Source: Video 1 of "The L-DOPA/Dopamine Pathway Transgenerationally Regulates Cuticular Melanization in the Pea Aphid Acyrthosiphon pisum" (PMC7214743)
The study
The authors inject adult wingless pea aphids (Acyrthosiphon pisum, red strain) with dsRNA against tyrosine hydroxylase (TH), the enzyme that makes L-DOPA, after moving them as newborns from broad bean (high L-DOPA) to white clover (low L-DOPA). They then examine the mothers and their daughters.

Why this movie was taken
It follows early cuticle tanning in first-instar daughters. Two nymphs on a leaf are filmed together in colour under a microscope; there is no fluorescent marker, so colours are those of the animals and leaf. In the first frame the left nymph is labelled dslta (mother given control dsRNA against a mouse gene) and the right one dsTH (mother given TH dsRNA). The last frame has no labels, so identity there is presumed from position. The paper mentions 3 h of monitoring, but frame interval and scale are not given, and whether "50X" means magnification or playback speed is unclear. Many frames are repeats.

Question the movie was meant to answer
How does the colour of the body and appendages change over time in each nymph, and how do the two compare?

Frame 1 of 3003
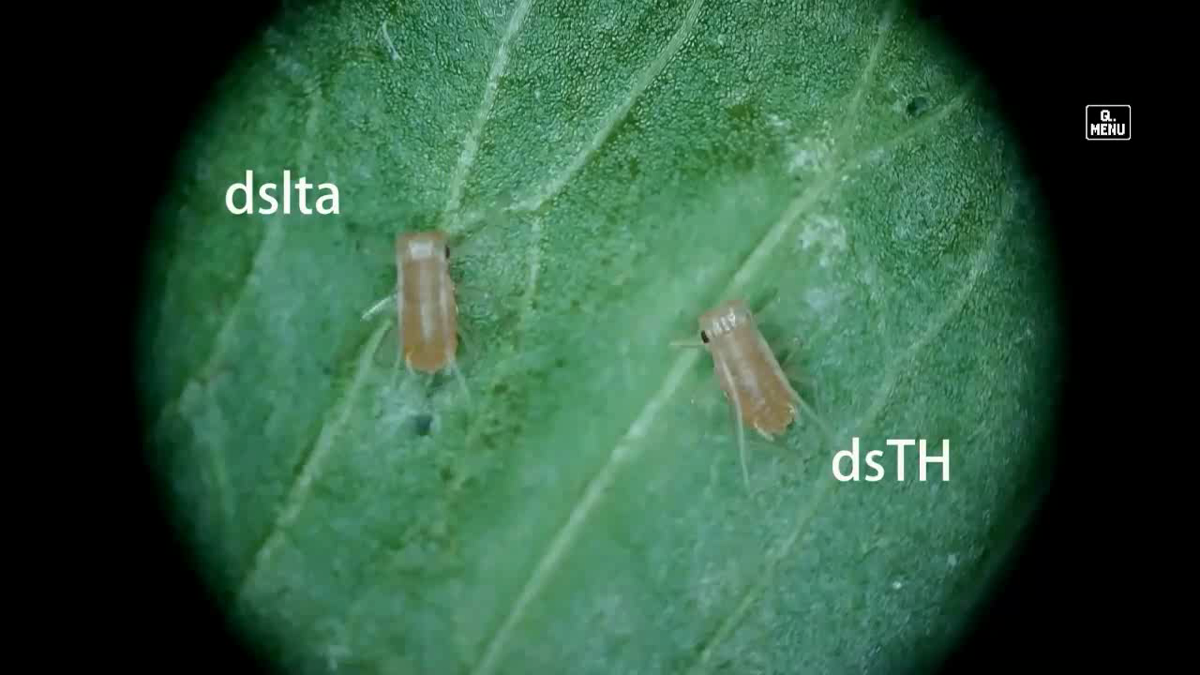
Each nymph is a newly emerged first instar in a largely untanned cuticle. The legs and antennae that can be made out are pale and translucent, while the eyes are already dark because their separate screening pigments form in the embryo. The orange-red body colour comes largely from carotenoids, known from other work to be made by the aphid itself, and it shows through the clear cuticle, so body colour alone is a poor measure of tanning.

In insects generally, epidermal TH converts tyrosine to L-DOPA, which is decarboxylated to dopamine. Dopamine and its acyl derivatives are secreted into the cuticle and oxidised to quinones, which crosslink proteins and, by some routes, form dark melanin. In pea aphids, tyrosine precursors come from *Buchnera*, and TH transcript rises in late embryos and falls after birth (PMC3660198), so the pathway is prepared before birth.

The daughters developed inside injected mothers, so the treatment could act through dsRNA reaching the embryos or through a reduced maternal L-DOPA supply. Low-L-DOPA clover limits dietary rescue. If TH is limiting, the dsTH daughter should darken later or less than the dslta control, most readably in its appendages.

The long leg segments look similarly pale, but a grey smudge behind the control's abdomen, where hind-leg ends should lie, may be early pigment. The baseline may therefore not be equal; exact ages are unknown, and there is only one animal per treatment.

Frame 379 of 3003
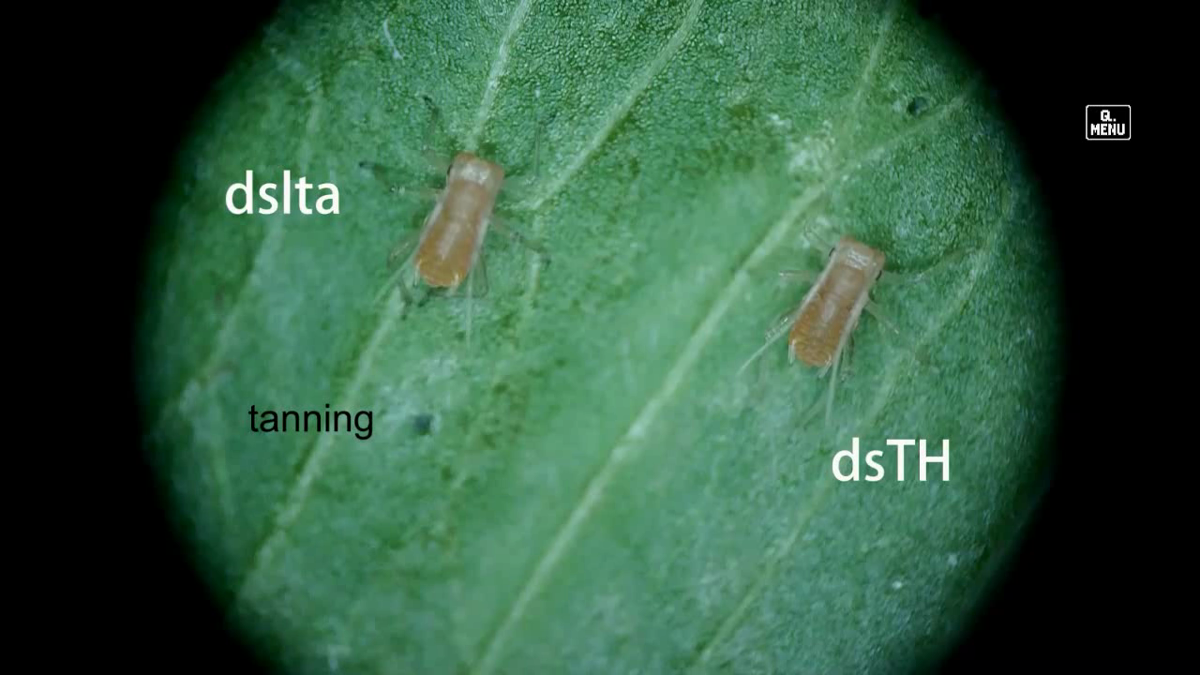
The control (dslta) daughter's outer legs show a modest early darkening from ends that were already pigmented, while the dsTH daughter remains pale. The control's hind-leg ends are plainly dark within the first dozen or so frames, before she walks, so the treatments did not start from an equal baseline. After she repositions, her fore- and mid-leg ends deepen a little and level off before this stretch ends, although focus stays the same. Some of that gain comes in small steps, so slight posture changes may contribute. The added word "tanning" is the authors' reading.

Quinones and melanin are probably accumulating first in the control's distal leg cuticle, some of it before filming or before birth, consistent with a more limited catecholamine supply in dsTH. An older control would look the same. Both trunks stay orange, with no clear divergence.

Both nymphs walk early, the dsTH one in two bouts, then settle with antennae swept back, a posture compatible with probing, though no stylet insertion is visible. The dsTH nymph's legs and antennae stay translucent, yet she walks.

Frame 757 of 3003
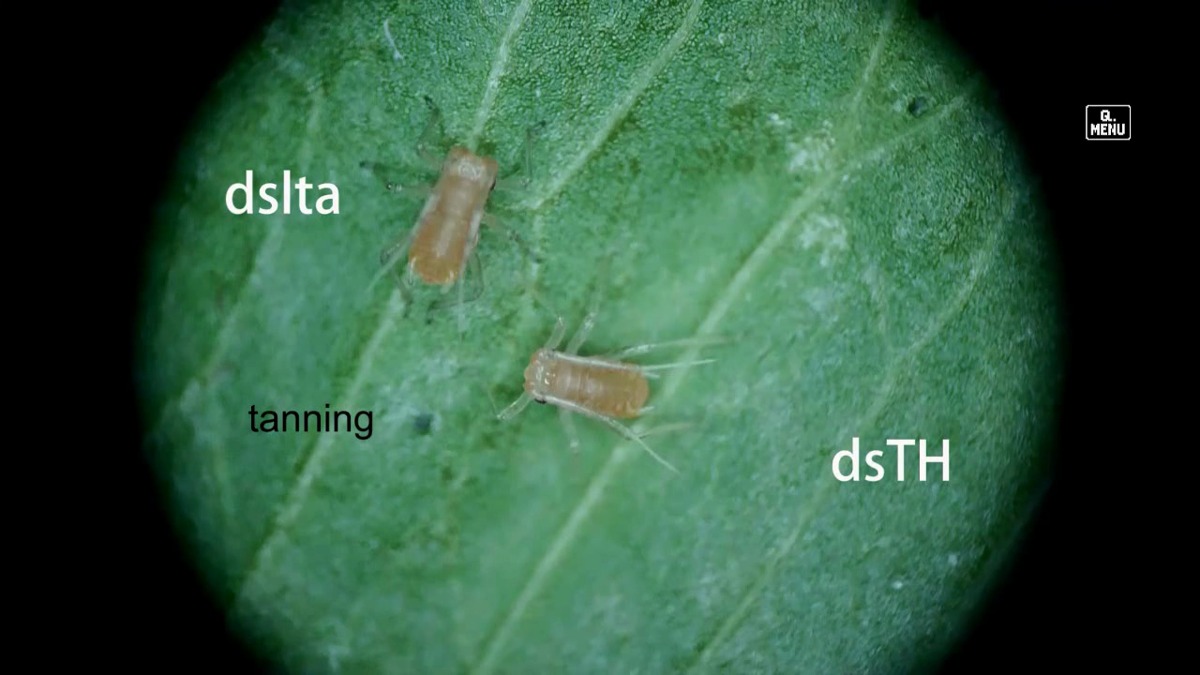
The control's leg pigment holds nearly steady, while the dsTH daughter's has made no visible start. The dslta nymph stays put, and grey now outlines her legs more crisply on both sides, but the leg ends are no darker than at the end of the last stretch and focus sharpens slightly partway through. Faint grey gaps now interrupt her swept-back antennae, possibly the first sign of quinone-derived pigment at antennal joints. Her trunk is still orange.

The dsTH nymph abruptly leaves its site, walks toward the control, turns and settles beside it with antennae swept back. Its splayed legs are pale and translucent along their visible length, so hidden legs no longer readily explain the difference between the animals. This fits limited catecholamine supply, but a younger nymph would look the same.

Its walking shows that visible darkening is not needed for working legs. In other insects, N-acetyldopamine crosslinks cuticle with little colour, so paleness alone cannot show how stiff this cuticle is. If it had been probing, it must have withdrawn its stylets; sustained feeding at the first site is therefore unlikely.

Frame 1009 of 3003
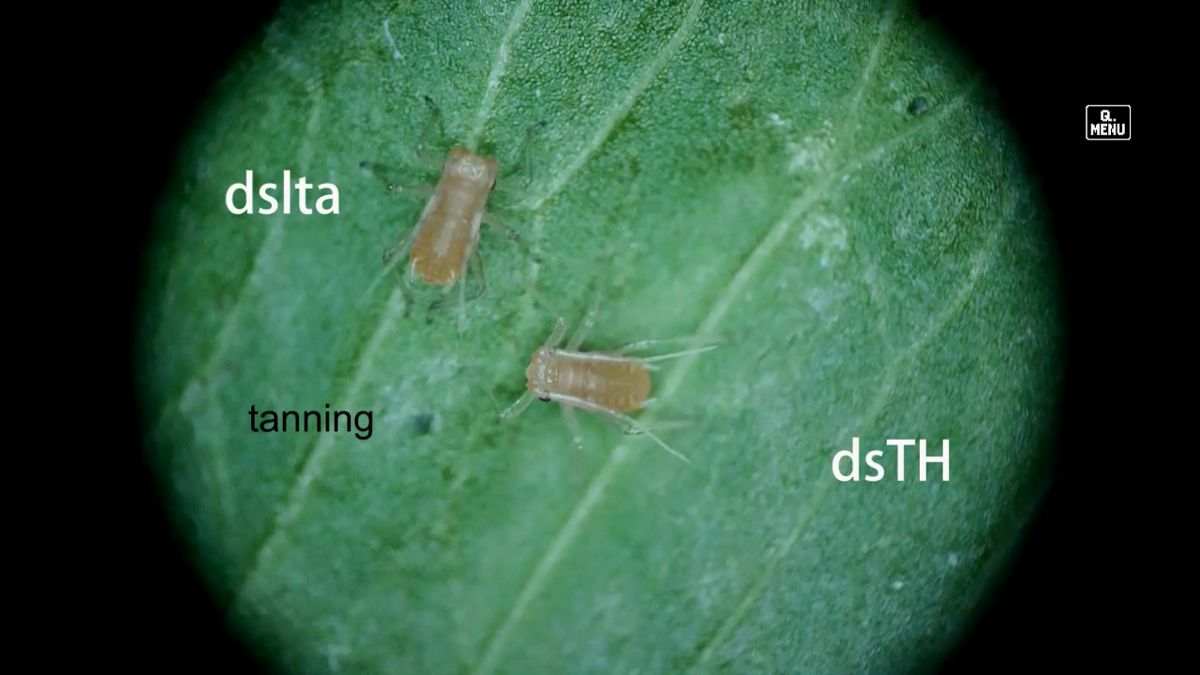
The difference in leg pigment persists, but neither nymph takes a clear new step in tanning. The control's outer leg segments are at most slightly greyer than before, while the leg bases near its body remain pale. That contrast within single legs suggests pigment is forming unevenly along the limb, perhaps because distal epidermis secretes or oxidises more catecholamine, or starts earlier. Thin, translucent bases could exaggerate it.

The dsTH daughter's legs and antennae are still largely translucent. A trace of grey may be present at some leg ends, but it is too faint to call an onset. Delayed tanning and a lasting block therefore both remain possible. Both trunks are still orange.

The dsTH nymph now keeps its new site, making only small adjustments of body and appendages with its antennae swept back. This sustained stillness fits probing or rest better than continued searching, although its stylets cannot be seen. Because the real elapsed time is unknown, the near-plateau gives no tanning rate.

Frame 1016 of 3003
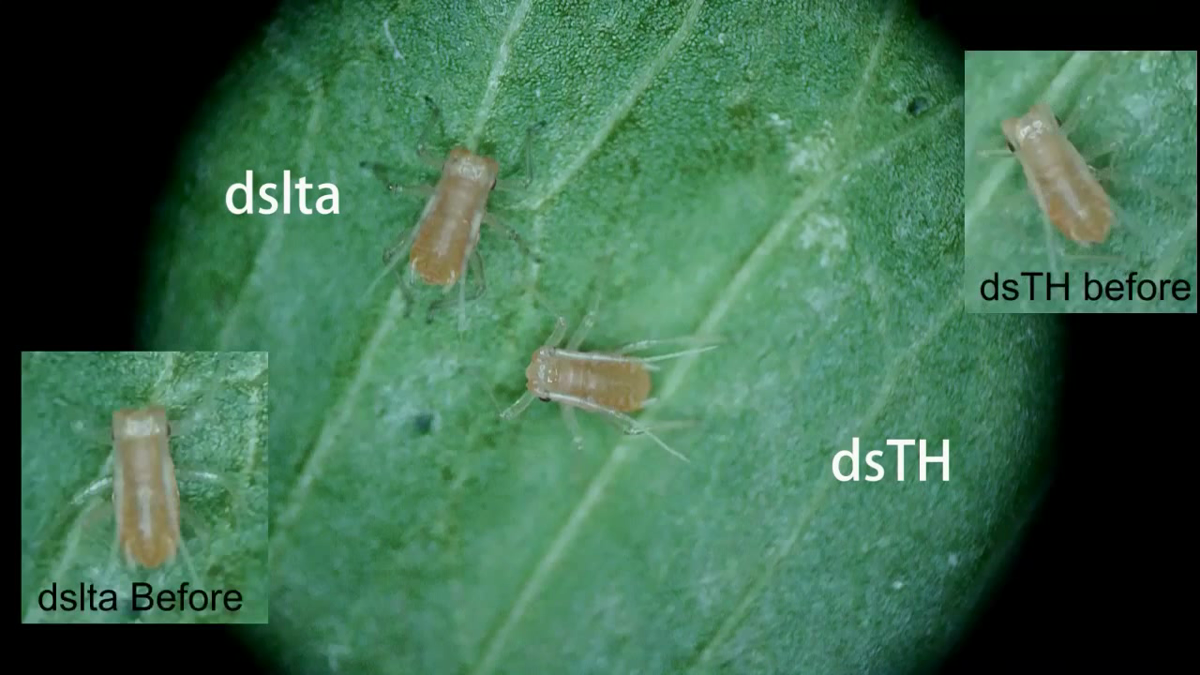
Neither nymph changes over these few frames: both hold position and their cuticle pigment is the same. The biological information comes from the inset "before" views the authors add here, which place each animal beside its own earlier state.

The control daughter has gone from pale, glassy legs, seen best where they arch out beside its body, to legs outlined in grey. This supports real pigment gain in its leg cuticle, probably from catecholamine-derived quinones and melanin. The gain is securest along these longer segments, because its hind-leg ends were already dark soon after the start. The dsTH daughter has pale appendages in both views, as expected if TH activity limits the precursor supply, though a younger animal could also look this way.

Both trunks remain orange. The insets are brighter and hazier, so small shifts in body shade should not be read as tanning. Appendage colour remains the informative difference, in one animal per treatment.

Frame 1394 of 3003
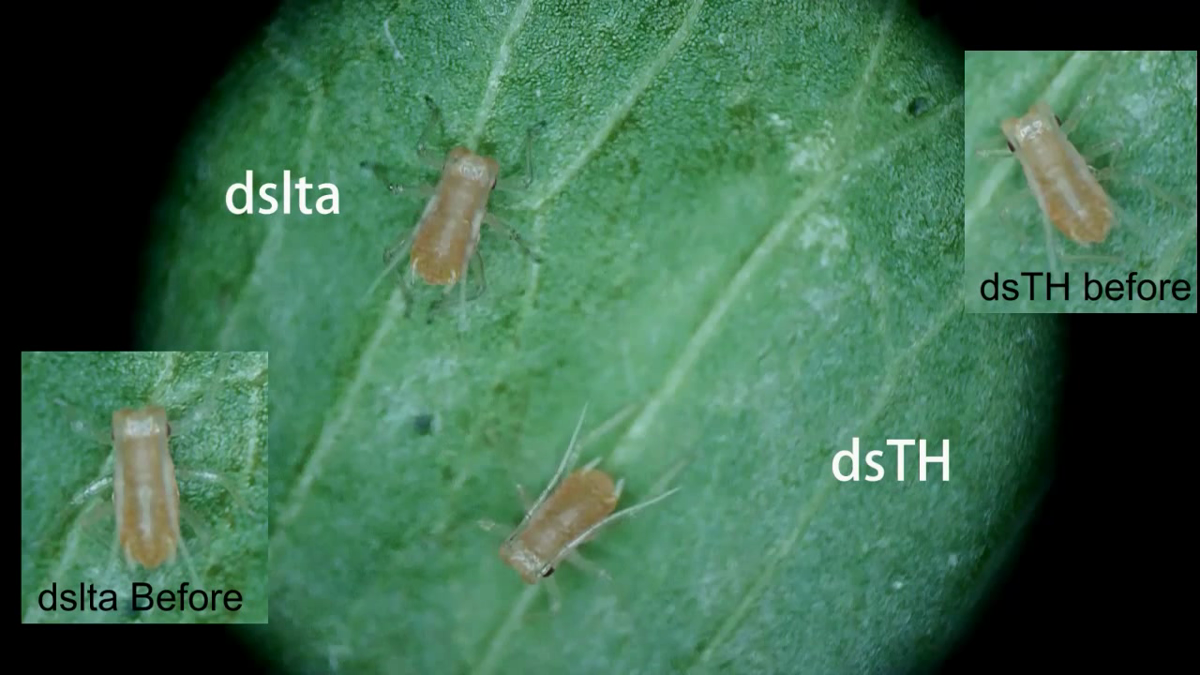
The dsTH daughter abandons its second site and settles again, while tanning shows no clear advance in either animal. It first holds still, then shifts its antennae forward and back, walks away from the control, and turns to lie along a leaf vein with its antennae swept back once more. The earlier stillness was therefore a temporary stop, not lasting settlement. Aphids commonly make short test probes before sustained phloem feeding, so this may be renewed site selection, but no stylets are visible and disturbance could also prompt it.

In the new pose its antennae, legs and the short paired projections at the rear, probably cornicles, are all still pale. Paleness seen from several angles argues against posture hiding pigment, and is consistent with a continuing shortage of TH-derived precursors, or with younger age.

The control stays in place with its grey outer legs essentially unchanged, so its visible pigment has plateaued over this stretch. Both trunks remain orange.

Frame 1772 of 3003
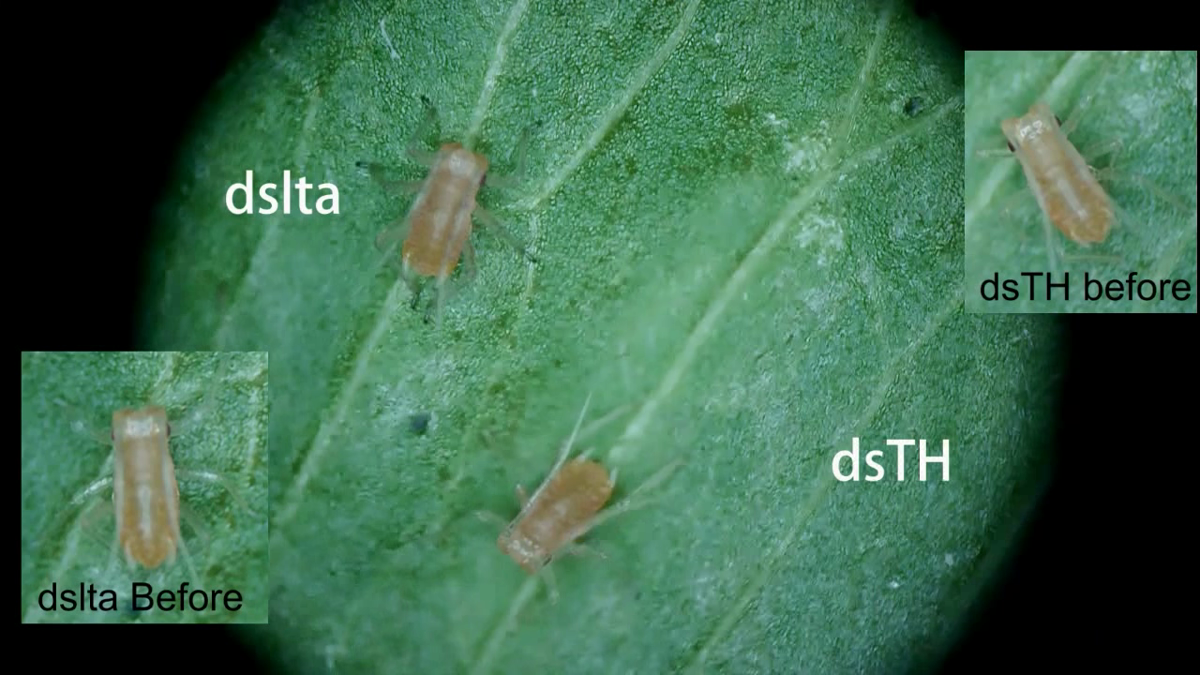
The control daughter's early pigment is now clearly seen outside her legs, at antennal joints and cornicle tips. She draws in a hind leg and brings her antennae over her back, and with her raised body sharp, narrow grey bands stand out along both antennae, while the ends of her cornicles are dark and their shafts pale. Faint grey gaps were already present along her antennae, so the sharper view and new posture may reveal older bands as well as new pigment; the cornicle tips looked paler early on. Her outer legs hold steady. Pea aphids commonly carry pigment at antennal joints, tarsi, tibial ends and cornicle tips, so the local epidermis probably sets where catecholamines are secreted or oxidised.

The dsTH daughter's antennae show only fine marks and no comparable bands, and her cornicles and legs stay pale, as expected from a precursor shortage or a younger age.

At the end, focus moves down to the leaf surface: the control's leg ends look abruptly darker while her raised leg bases, antennae and cornicles blur, and neither is a pigment change. The dsTH nymph stays beside the vein, adjusting her antennae. Longer probing is plausible, but feeding cannot be seen.

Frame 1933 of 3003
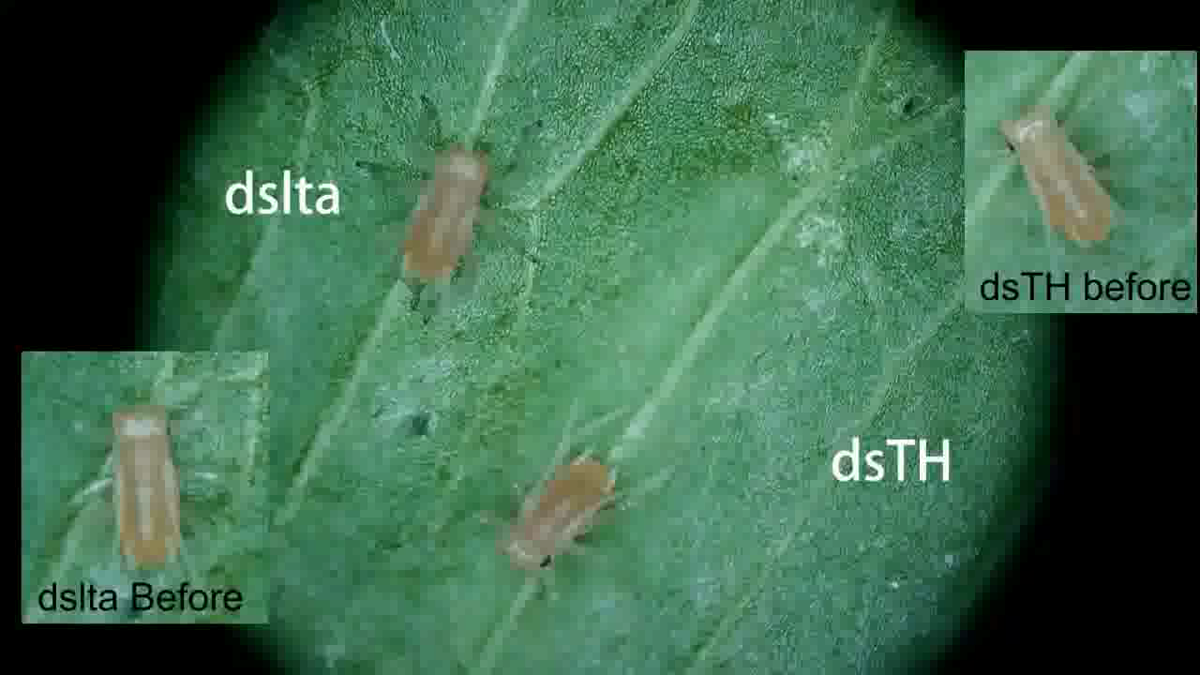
Tanning does not advance visibly in either daughter. The control keeps dark outer leg segments, including the leg ends behind its abdomen, with paler bases and an orange trunk. Its pigment has therefore stayed regional through another stretch, as expected if the leg epidermis sets where catecholamines are deposited or oxidised, though slow deposition below visibility cannot be excluded.

The dsTH daughter's legs and antennae remain pale, still without a convincing onset. Their near-disappearance at the end is compression, since the fixed "before" views lose detail too. One antenna swings inward over her trunk and uncovers her dark eye, which shows that screening pigment is present despite the pale cuticle. In other insects these eye pigments are mainly ommochromes made from tryptophan, so they would not depend on TH.

She otherwise holds her place beside the vein. This longer stay makes probing or rest more plausible than searching, but feeding remains unproven.

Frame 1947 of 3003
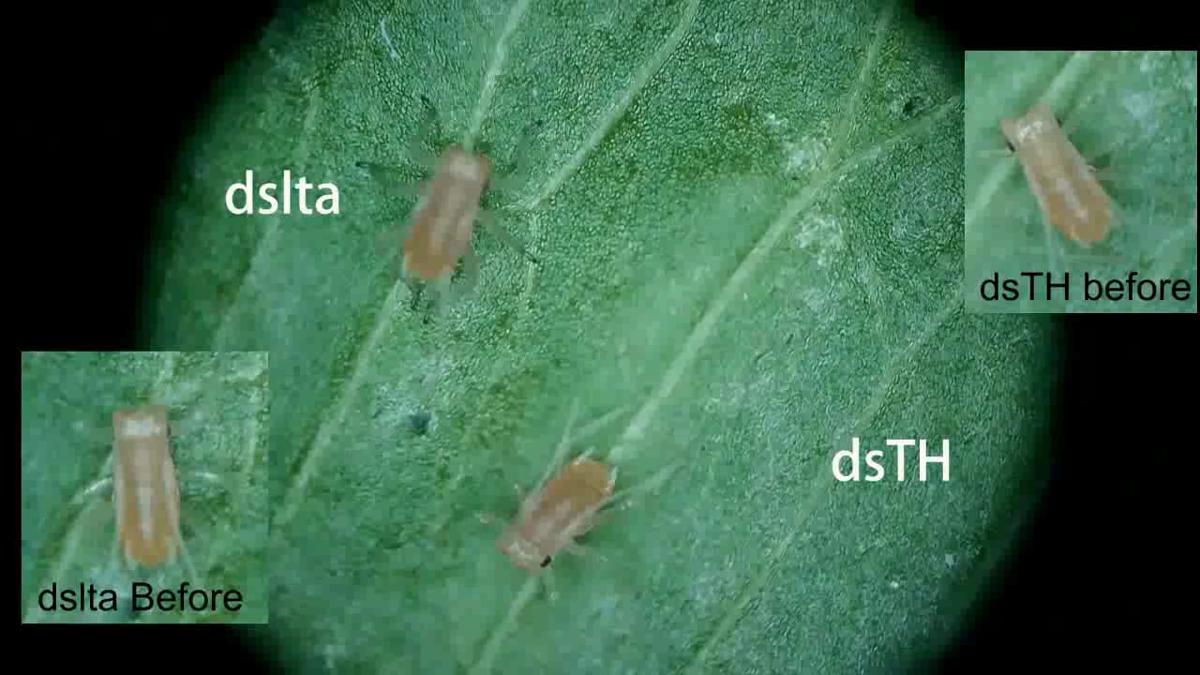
Neither daughter changes over these few frames: both hold their pose, and tanning does not advance. The dsTH nymph's legs and antennae become distinct again, but the fixed "before" views sharpen at the same moment, so this is recovered image detail rather than new cuticle or pigment. It supports the earlier view that their near-disappearance was compression.

The recovered detail shows the dsTH nymph's trailing hind appendages still pale and translucent along their visible length, while the control's outer leg segments are grey to dark, including those behind its abdomen. The difference therefore persists with both animals at rest in the same view. It still fits a limited supply of TH-derived catecholamines in the dsTH leg epidermis, with younger age the main alternative. Both trunks stay orange, as expected if their colour comes mostly from carotenoids beneath the cuticle.

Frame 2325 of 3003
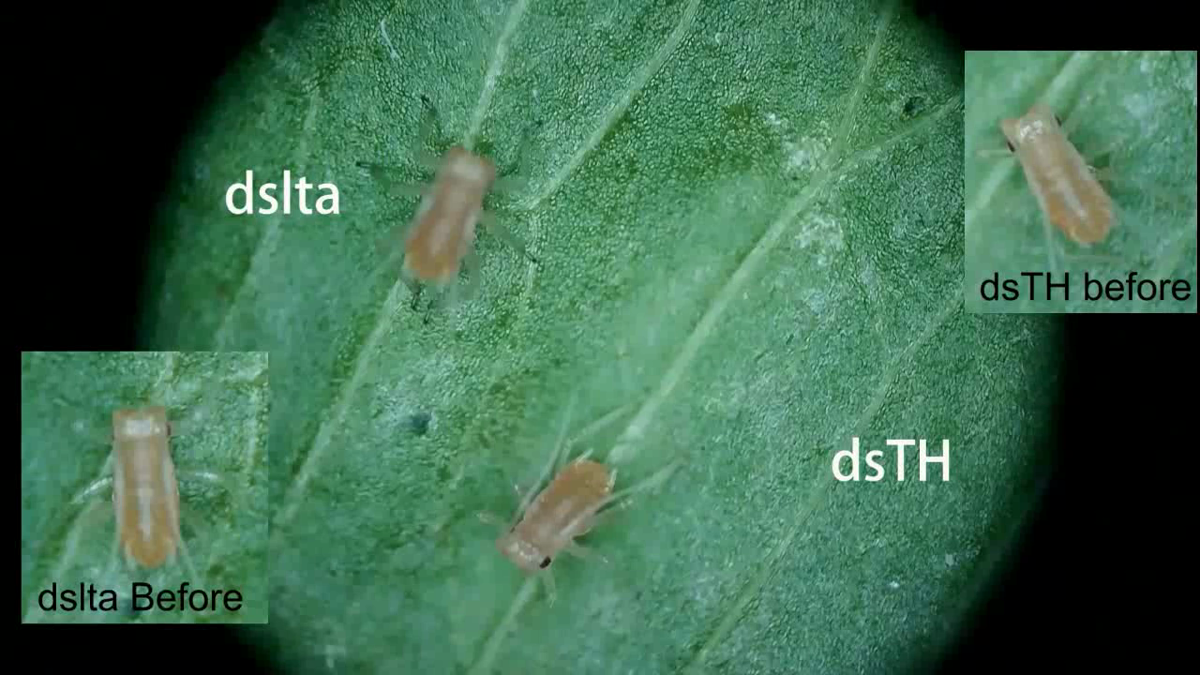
Tanning makes no visible advance in either daughter, and both stay settled. The control's leg ends are dark throughout, including those behind its abdomen, while its trunk stays orange. Its leg epidermis is therefore either adding pigment too slowly to see or has largely finished this early regional deposition. Because many frames are repeats, this stretch may cover little real time and cannot show that tanning is complete.

The dsTH daughter's antennae and legs remain pale, still consistent with a shortage of TH-derived catecholamines or with younger age. The comparison is weakest at the leg tips. The control's lie against sharply focused leaf, but the leaf around the dsTH nymph is softer than her body, so a trace of pigment in her tarsi could be missed. The paleness of her longer leg segments is more secure.

She remains beside the vein with at most small adjustments of her appendages. Probing or rest is still plausible, but feeding is not shown.

